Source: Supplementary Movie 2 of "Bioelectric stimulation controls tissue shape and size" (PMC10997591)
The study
The authors grow hollow three-dimensional epithelial tissues in a hydrogel inside a perfused bioreactor, apply a direct-current electric field, and film how the tissues respond.

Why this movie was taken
It is part of the basic description of untreated (no inhibitor) MDCK-II canine kidney cysts under medium current (1.1 mA/mm², about 7.5 V/cm). A cyst is a single layer of cells around a fluid-filled lumen, grown from one cell for 96 h in Geltrex. Two panels show the same cyst in 40x spinning-disk confocal optical sections: left, membrane dye (MemGlow 488, green); right, nuclei (Hoechst 33342, cyan). "Field -->" marks stimulation on, with the field pointing right (anode left, cathode right); it is already printed at 0 min. One frame every 10 min; the printed clock runs from 0 to 100 min, although the legend mentions 3 h of stimulation. Scale bar 50 µm.

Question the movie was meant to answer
Does the cyst change in size, shape or cell arrangement while the field is on, and if so, how, where and when?

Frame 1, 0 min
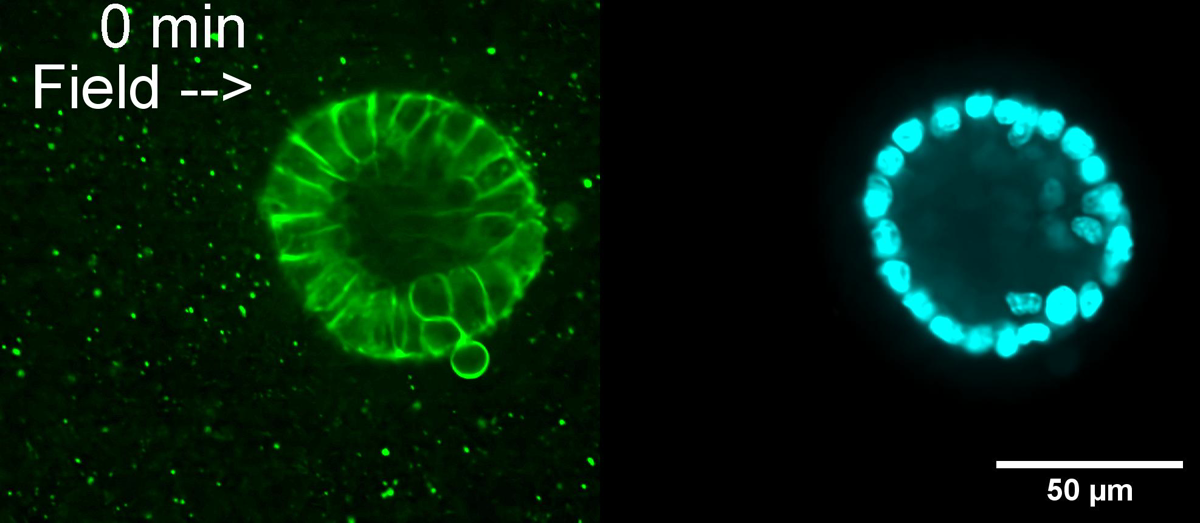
This cyst is a closed sac of MDCK-II kidney cells, one layer thick. The basal surfaces grip the Geltrex, the apical surfaces face the lumen, and tight junctions seal the lateral contacts near the apex. In MDCK cysts generally, chloride secreted through apical channels draws sodium and water into the lumen [PMC3594167]. In small MDCK lumens, though, pressure alone does not set size and shape, and the area the apical surfaces prefer also matters [PMC8460836]. An external field could perturb ion transport and so lumen volume, or steer cells as in electrotaxis. Because the field has a direction, anode-facing and cathode-facing cells need not respond alike.

At the start the epithelium is nearly round, roughly 75 µm across. MemGlow outlines tall, wedge-shaped cells spanning a wall nearly 20 µm thick around a modest lumen, so the cells are not stretched thin by lumen pressure. Hoechst shows most nuclei close to the basal surface, in a ring with no obvious bias along the field. The cathode-facing side is less regular: a few nuclei sit closer to the lumen, perhaps from crowding, division or an oblique cut through the wall. Beneath swollen-looking cells there, a membrane sphere about 10 µm wide bulges into the gel without a clear nucleus, probably a bleb. With the field already marked on, this is a starting reference rather than a confirmed pre-stimulus baseline.

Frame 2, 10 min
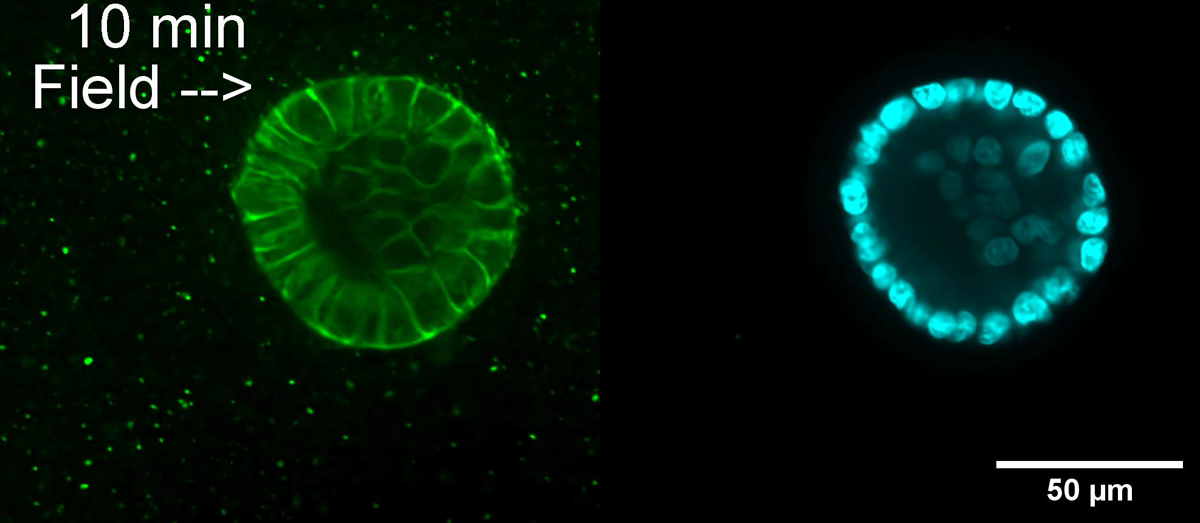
The cyst has not clearly inflated or collapsed after 10 min. Its diameter is still about 75 µm, and the anode-facing cells remain tall, so any early change in ion and water transport has not yet measurably stretched this wall.

What is new is a patch of cells seen end-on across the cathode-facing part of the lumen: MemGlow draws a honeycomb of lateral junctions, and Hoechst shows dim, mostly blurred nuclei inside it. The simplest reading is that the section now catches part of the curved cap of the epithelium, after a focus shift, a tilt or rotation of the cyst. Cells thickening or crowding into the lumen on the cathode side is possible, but one plane cannot separate the two. The bright peripheral nuclei still form a basal ring, which argues against wholesale rearrangement.

The whole cyst sits several micrometres toward the anode, but the gel specks do not match well enough to exclude sample drift. The basal membrane sphere fades to a barely visible blur at the same place on the wall, so it has more likely left the plane than retracted or detached.

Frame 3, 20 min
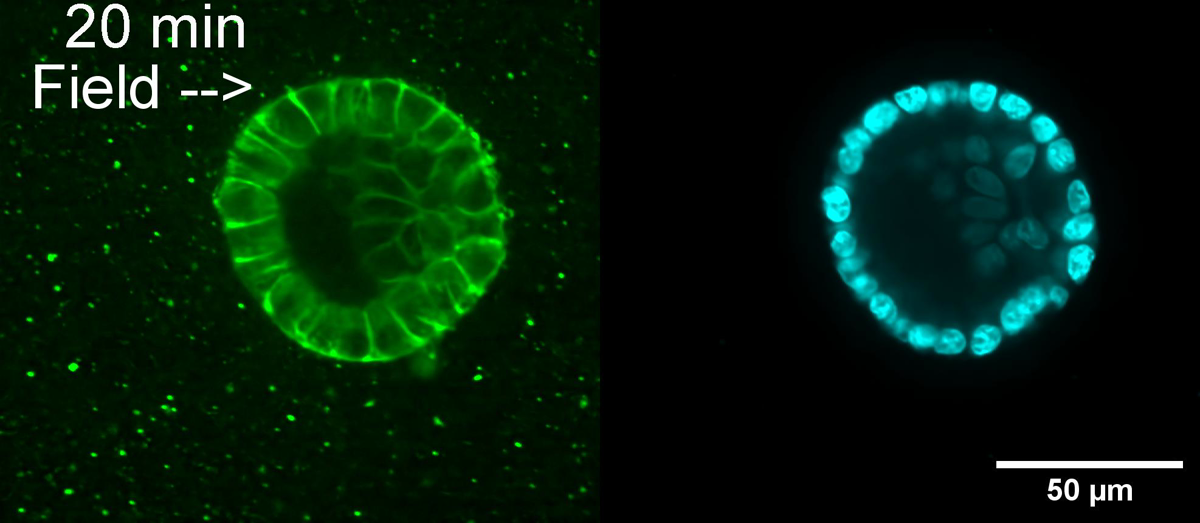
The epithelium holds its architecture 20 min into the field while the lumen seems to be opening slightly. Peripheral nuclei can be matched almost one-to-one and in the same order, so the cells have not swapped neighbours nor has the ring rotated in this plane. The cyst is perhaps 2-3% wider, and MemGlow shows a clearer lumen beside somewhat shorter anode-facing cells. Early fluid entry could do this, but so could a section nearer the equator.

The end-on patch has withdrawn toward the cathode. Its anode-most nuclei fade, and several others now look oval, roughly along the field axis. Cells there may be stretching or being pulled cathodeward, or the section may cut the tilted cap differently.

Bright gel specks shift toward the anode by about the same few micrometres as the cyst, so this step is drift rather than migration. The bleb-like membrane bulge on the cathode side brightens at its earlier site, still out of focus and without an obvious nucleus.

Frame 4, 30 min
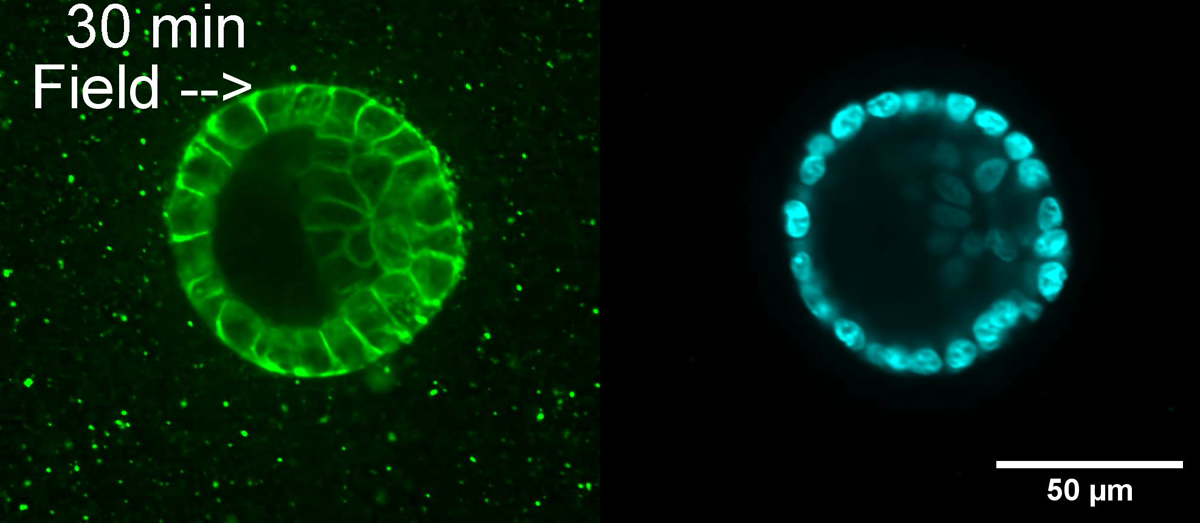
The cyst is now probably inflating. Its diameter has grown another 3-4%, to about 79 µm, and the ring of nuclei has widened by a similar amount. Because the same nuclei keep their order around the ring, and the same dim cap nuclei remain visible, a large focus shift is a less likely explanation than at 20 min.

MemGlow shows the lumen opening most clearly beside the anode-facing cells, which have shortened from roughly 15 to 12 µm, as a sealed sheet would if it stretched around more fluid. Salt uptake with water following is the likely cause, but one movie without a field-off control cannot show that the field drives it.

The cathode-side cells still fill much of this section, their lateral membranes converging like a rosette. The wall may be thinning unevenly, or the tilted cap may hide lumen there. Gel specks move anodeward almost as far as the cyst, so most of its displacement is drift. The faint basal bulge persists.

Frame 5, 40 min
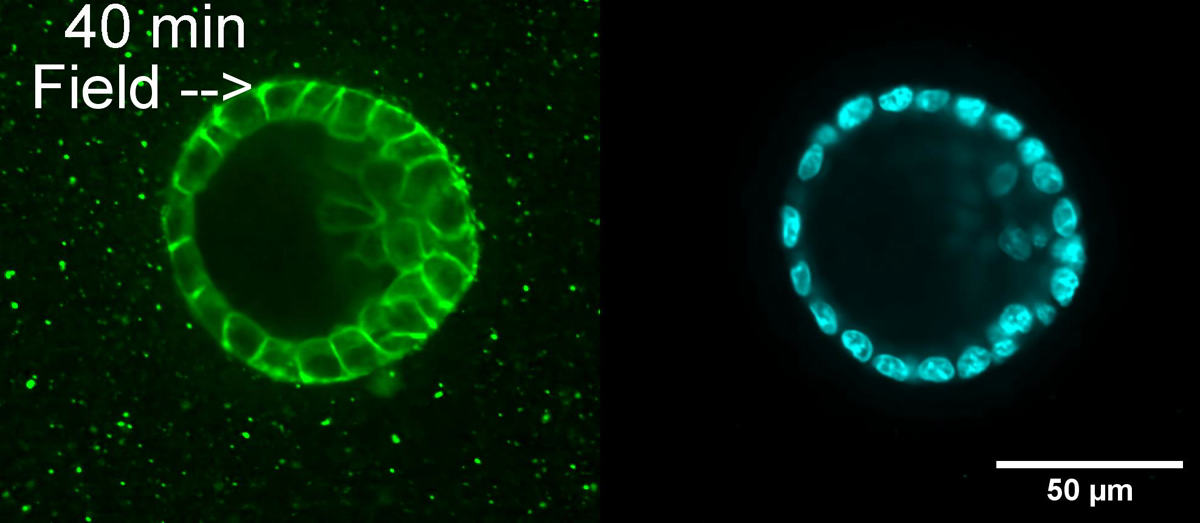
Inflation of the cyst is now more convincing, and its wall is thinning unevenly. The outer diameter has grown another 4-5%, to about 82 µm. If the cyst is roughly spherical, the whole sac now encloses about 30% more volume than at 0 min. The anode-facing cells have shortened from about 12 to 8 µm, and their nuclei have become narrow ovals lying along the wall, as expected when a sealed sheet stretches around accumulating fluid.

The flank cells are also starting to slide cathodeward. Measured against the gel, both flanks move about 1-2 µm toward the cathode. Even their anode-side parts move nearly 1 µm that way, although simple inflation would push them toward the anode. Nuclear order is kept, so the sheet moves without obvious neighbour exchange. Basal crawling or contraction on the cathode side could pull it, while a tilt of an off-centre section could contribute.

The cathode-facing cells stay tall and crowded. The end-on patch retreats toward them as most of its nuclei fade, which may only be the cap lifting out of the section. Relative to the gel, the anode-side edge moves outward about 1 µm and the cathode-side edge about 2 µm. No cells are visibly lost, and the basal bulge persists.

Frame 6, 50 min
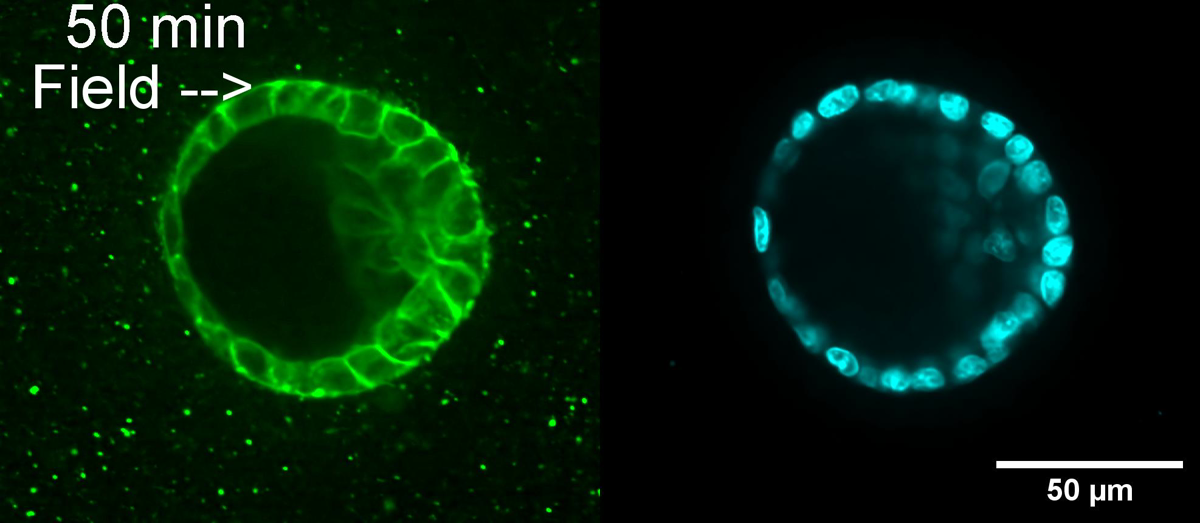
The cyst keeps inflating, and the anode-facing wall takes up most of the stretch. Its outer diameter rises another 4-5%, to about 86 µm. If it is near-spherical, total volume is now about 1.5 times that at 0 min, consistent with continuing fluid entry into a sealed lumen. MemGlow shows the anode-facing cells thinned from about 8 to 5 µm, with no visible gap between them. Hoechst shows the same nuclei there in order, flatter and roughly 20-25% farther apart, while cathode-edge nuclei keep nearly the same spacing.

Once part of the wall is thinner, a shared lumen pressure puts more stress on it, so thinning could reinforce itself. A cathodeward pull probably adds to this: both flanks move a further 0.5-2 µm toward the cathode relative to the gel, again including their anode-side parts. The two ends move outward by similar amounts, about 2 µm each, so the sac is expanding in place while its wall shifts around it, rather than migrating.

The end-on cap no longer retreats relative to the cathode edge, and more faint nuclei reappear, so the cap reports changes in section rather than gathering. The basal bulge fades to a weak blur at the same site.

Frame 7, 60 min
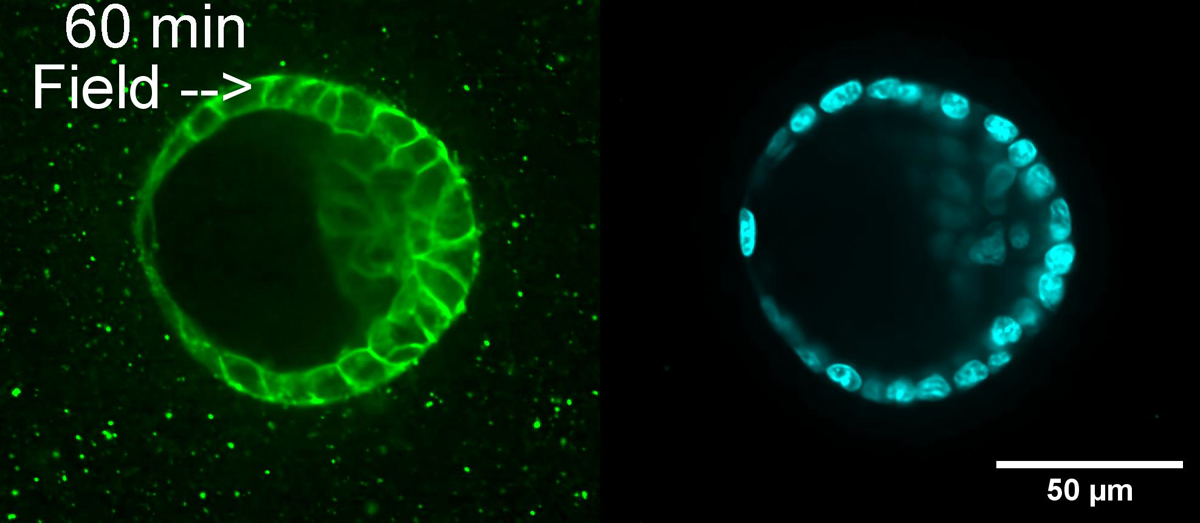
The cyst keeps filling at roughly the same pace, and its anode-facing cells are now close to squamous. The outer diameter rises another 4-5%, to about 90 µm, so a near-spherical sac would enclose about 1.7 times its volume at 0 min. MemGlow shows the anode-facing wall thinned from about 5 µm to roughly 4 µm around its flattened nucleus and less beside it. That nucleus and its two neighbours have moved another 20-25% apart, while cathode-edge nuclei keep nearly the same spacing and their cells stay tall. No gap is visible, and continued growth suggests the tight junctions still hold pressure.

The flank cells keep sliding: both flanks, from their anode-side to their cathode-side parts, shift about 2 µm cathodeward relative to the gel. The sheet is therefore not just ballooning where it is weakest. Cells are being carried toward the cathode as the anode wall is drawn out behind them, perhaps by electrotactic crawling or cathode-side contraction. The end-on cap keeps its extent and adds nothing to this.

Gel specks shift anodeward with the cyst, somewhat farther beside its anode face than its cathode face. Relative to them the two ends move outward equally, about 1.5 µm each, which fits drift plus an expanding sac rather than migration of the whole cyst.

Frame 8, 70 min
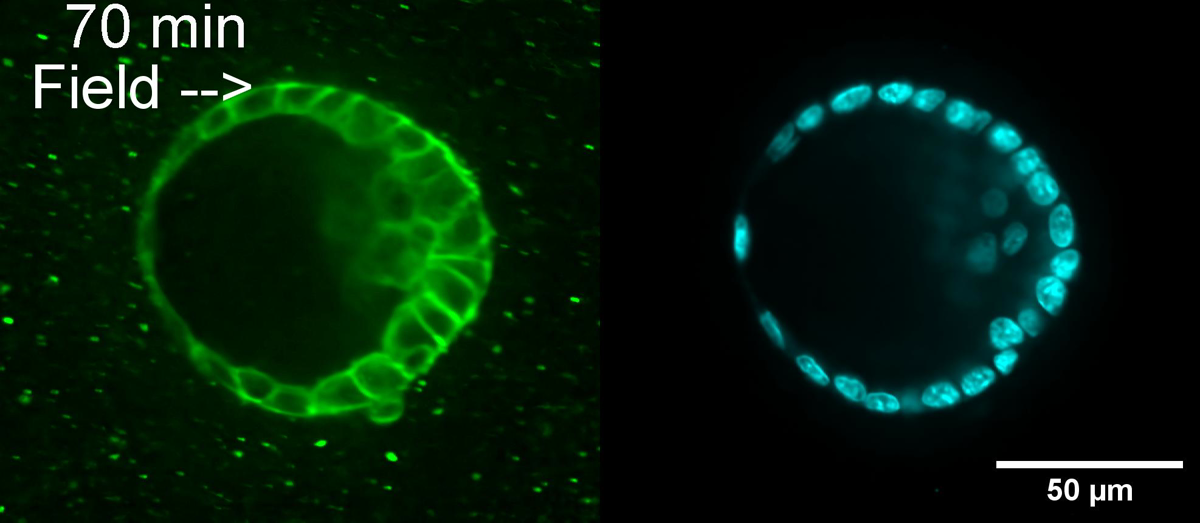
The cyst is still filling, but this step looks slower. Its diameter rises about 2-4%, more along the field than across it, so a near-spherical sac would now enclose roughly 1.8-1.9 times its volume at 0 min. The slight elongation along the field is tentative because gel specks are streaked by motion during the membrane exposure.

The most anode-facing nucleus and its neighbours have separated another 10-15%, while cathode-edge nuclei remain close together over tall cells. The flank nuclei lie another 2-3 µm toward the cathode relative to the middle of the cyst, so sliding continues as growth slows. The thin wall is still taking most of the stretch without a visible gap. Mounting tension or slower net fluid entry could explain the reduced growth, though one interval cannot establish a plateau.

The end-on cap loses its faintest, most anodeward nuclei, consistent with it lifting out of the section. On the lower cathode-facing flank, the basal bulge becomes sharply outlined, about 8 µm wide and without a distinct nucleus, beneath a swollen-looking cell. It sits where the blurred bulge has been all along, so it has probably come back into focus rather than newly formed. Blebs in other cells typically retract within 1-2 min [PMC4632591], so a bulge this durable may be a stalled bleb or a shed piece of cell.

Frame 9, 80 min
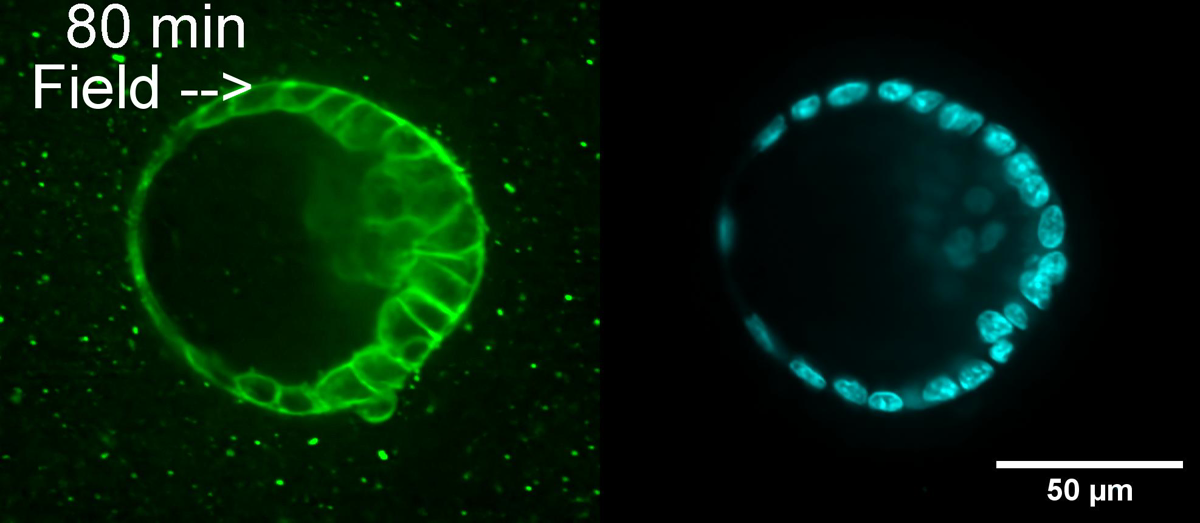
The cyst's growth has slowed again, and cathodeward movement of its wall now outpaces growth. It lengthens about 2% along the field, to roughly 96 µm, but does not widen across it, so net fluid gain is probably small and the 70-min hint of elongation is stronger. The three most anode-facing nuclei spread another 5-10%, and the thin wall shows no gap.

The cathode-facing nuclei, whose spacing had held while the sac grew, pack about 3-5% closer along the wall, and one neighbouring pair overlaps over still-tall cells. Gel specks drift about 2 µm anodeward, as does the cathode edge, whereas flank cells stay nearly still, so both flanks have shifted about 2-3 µm cathodeward relative to the gel. This continues the sliding seen since 40 min, now with little inflation to confuse it, and it begins to compress the cathode-side cells. Field-guided crawling or contractility could draw the cells while the anode wall yields, although a slight tilt could also bring nuclei together.

The cap nuclei move away from the cathode edge and blur, so the cap itself does not support gathering. The bleb-like bulge persists.

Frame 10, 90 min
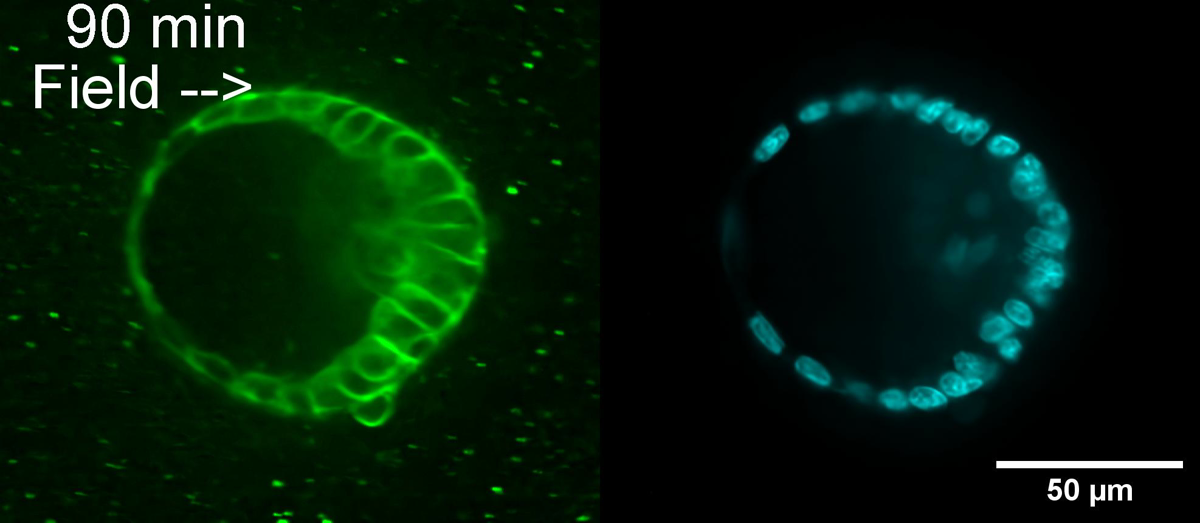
The cyst has stopped visibly inflating, and its cells are still redistributing around a roughly constant lumen. Its length stays near 96 µm while its width narrows slightly. Several anode-side and flank nuclei dim, so a section slightly off the equator may explain the narrowing better than fluid loss.

Both flanks move about another 1 µm cathodeward relative to the gel, less than in the previous interval. Nuclei approaching the cathode pack roughly 5-10% closer along one flank, and a gap about a fifth wider opens behind them beside the thin anode wall. MemGlow outlines narrower, tall cathode-facing cells arranged like a palisade. Uniform drift cannot change spacing, so this strengthens the reading of cathodeward gathering, although tilt and motion during exposure, which streaks the gel specks, still limit it.

The cells probably crawl on their basal side or contract toward the cathode, with intact junctions pulling the anode-side sheet thin. No gap is visible, and the bleb-like bulge persists. A second, very faint blur lies against the basal side of the cathode pole.

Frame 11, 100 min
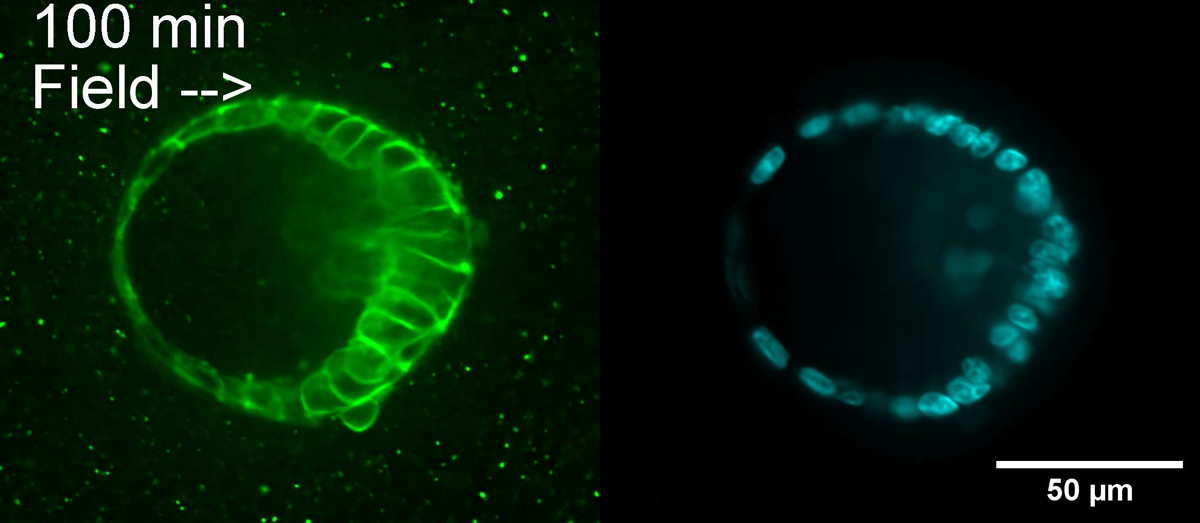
The cyst has reached a near-steady size with a strongly polarized wall. It stays about 96 µm along the field and 87 µm across, so net fluid entry has nearly stopped, although two flat intervals cannot prove a lasting plateau.

Redistribution continues weakly. The flanks shift about 1 µm farther cathodeward relative to the gel. Nuclei on one side of the cathode pole pack about 5% closer, while one gap near the thin anode wall widens by just over a tenth. Gel specks shift anodeward with the cyst, so it is not migrating as a whole.

Cathode-facing cells remain about 20 µm tall, roughly five times the anode-facing height, and the wall shows no gap. Since 30 min the mid-flank cells have moved about 11-12 µm cathodeward relative to the gel, first during inflation and then after it slowed. Inflation and gathering thus overlapped, and pressure plus cathodeward cell movement or contraction probably maintains the asymmetry. The cap blurs further, probably leaving the section. The old bulge persists, and the faint one at the cathode pole is clearer.

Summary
This MDCK-II cyst is a sealed epithelial sac whose lumen volume depends on ion-driven water entry, wall mechanics and tight junctions. At 0 min it was nearly round, about 75 µm across, with tall cells around most of the wall. It probably began inflating by 20-30 min and grew steadily until about 60 min. Growth then slowed, and size was nearly steady by 80-100 min, at about 96 µm along the field and 87 µm across. Total volume, wall included, rose roughly 1.7-1.9-fold if the cyst is near-spheroidal.

The anode-facing cells took most of the stretch, thinning from 15-20 µm to about 4 µm by 60 min without a visible gap, while the cathode-facing cells stayed tall. From 30-40 min onward both flanks also slid cathodeward relative to the gel, mostly 1-3 µm per 10 min and about 11-12 µm in all. From 80 min the cells near the cathode packed closer, with wider gaps behind them. Fluid entry and cathodeward crawling or contraction, acting at the same time, probably explain this. No lumen pressure, ion flux or cell force was measured.

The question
Yes, the cyst changes in size, shape and cell arrangement. Inflation is clear from 0, 30 and 50 min. Asymmetric thinning on the anode side is clear by 40-50 min and strongest from 80 to 100 min. Cathodeward sliding of the flanks is measurable from 40 min, and crowding near the cathode from 80 to 100 min. Opposite flanks move the same way while the two ends move outward about equally, so neither in-plane rotation nor whole-cyst migration explains it, though tilt of a single section could contribute. The end-on cap is not good evidence either way. The cyst becomes modestly longer along the field from about 70-80 min.

This movie alone, one cyst with no field-off period, cannot attribute the changes to the field. Companion cysts from the same paper support that link. One kept its diameter within about 2% for 50 min without field, then enlarged by up to about 44% during stimulation. In another, the tall side switched to the new cathode side within about 30 min of reversing the field. Behaviour after 100 min is not shown.

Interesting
1. Cathodeward sliding overlaps with inflation rather than following it. A companion cyst became asymmetric with almost no change in size, and another inflated with a more evenly thinned wall, so the two responses look separable and inflation need not weaken one side first. I am fairly confident of the overlap, less so of whether cells crawl or contract. Block chloride secretion, myosin and basal adhesion separately, and track all nuclei in 3D.

2. Inflation nearly stops while the cells keep redistributing. Wall tension may balance lumen pressure, secretion may fall, or junctions may leak. The slowing is fairly clear, but the cause is unknown. Measure lumen pressure and volume in 3D, follow a dextran tracer across the wall, and image beyond 100 min.

3. A membrane bulge without a distinct nucleus stays at one site on the cathode-side flank throughout, blurred from 10 to 60 min and sharp at 0 and from 70 to 100 min. A second, fainter one lies at the cathode pole by 90 min. Blebs in other cells usually retract within 1-2 min [PMC4632591], so the first may be a stalled bleb or a shed piece of cell. My confidence that the field matters is low, since it is present at 0 min. Image actin with a cell-death dye in 3D, with and without field.

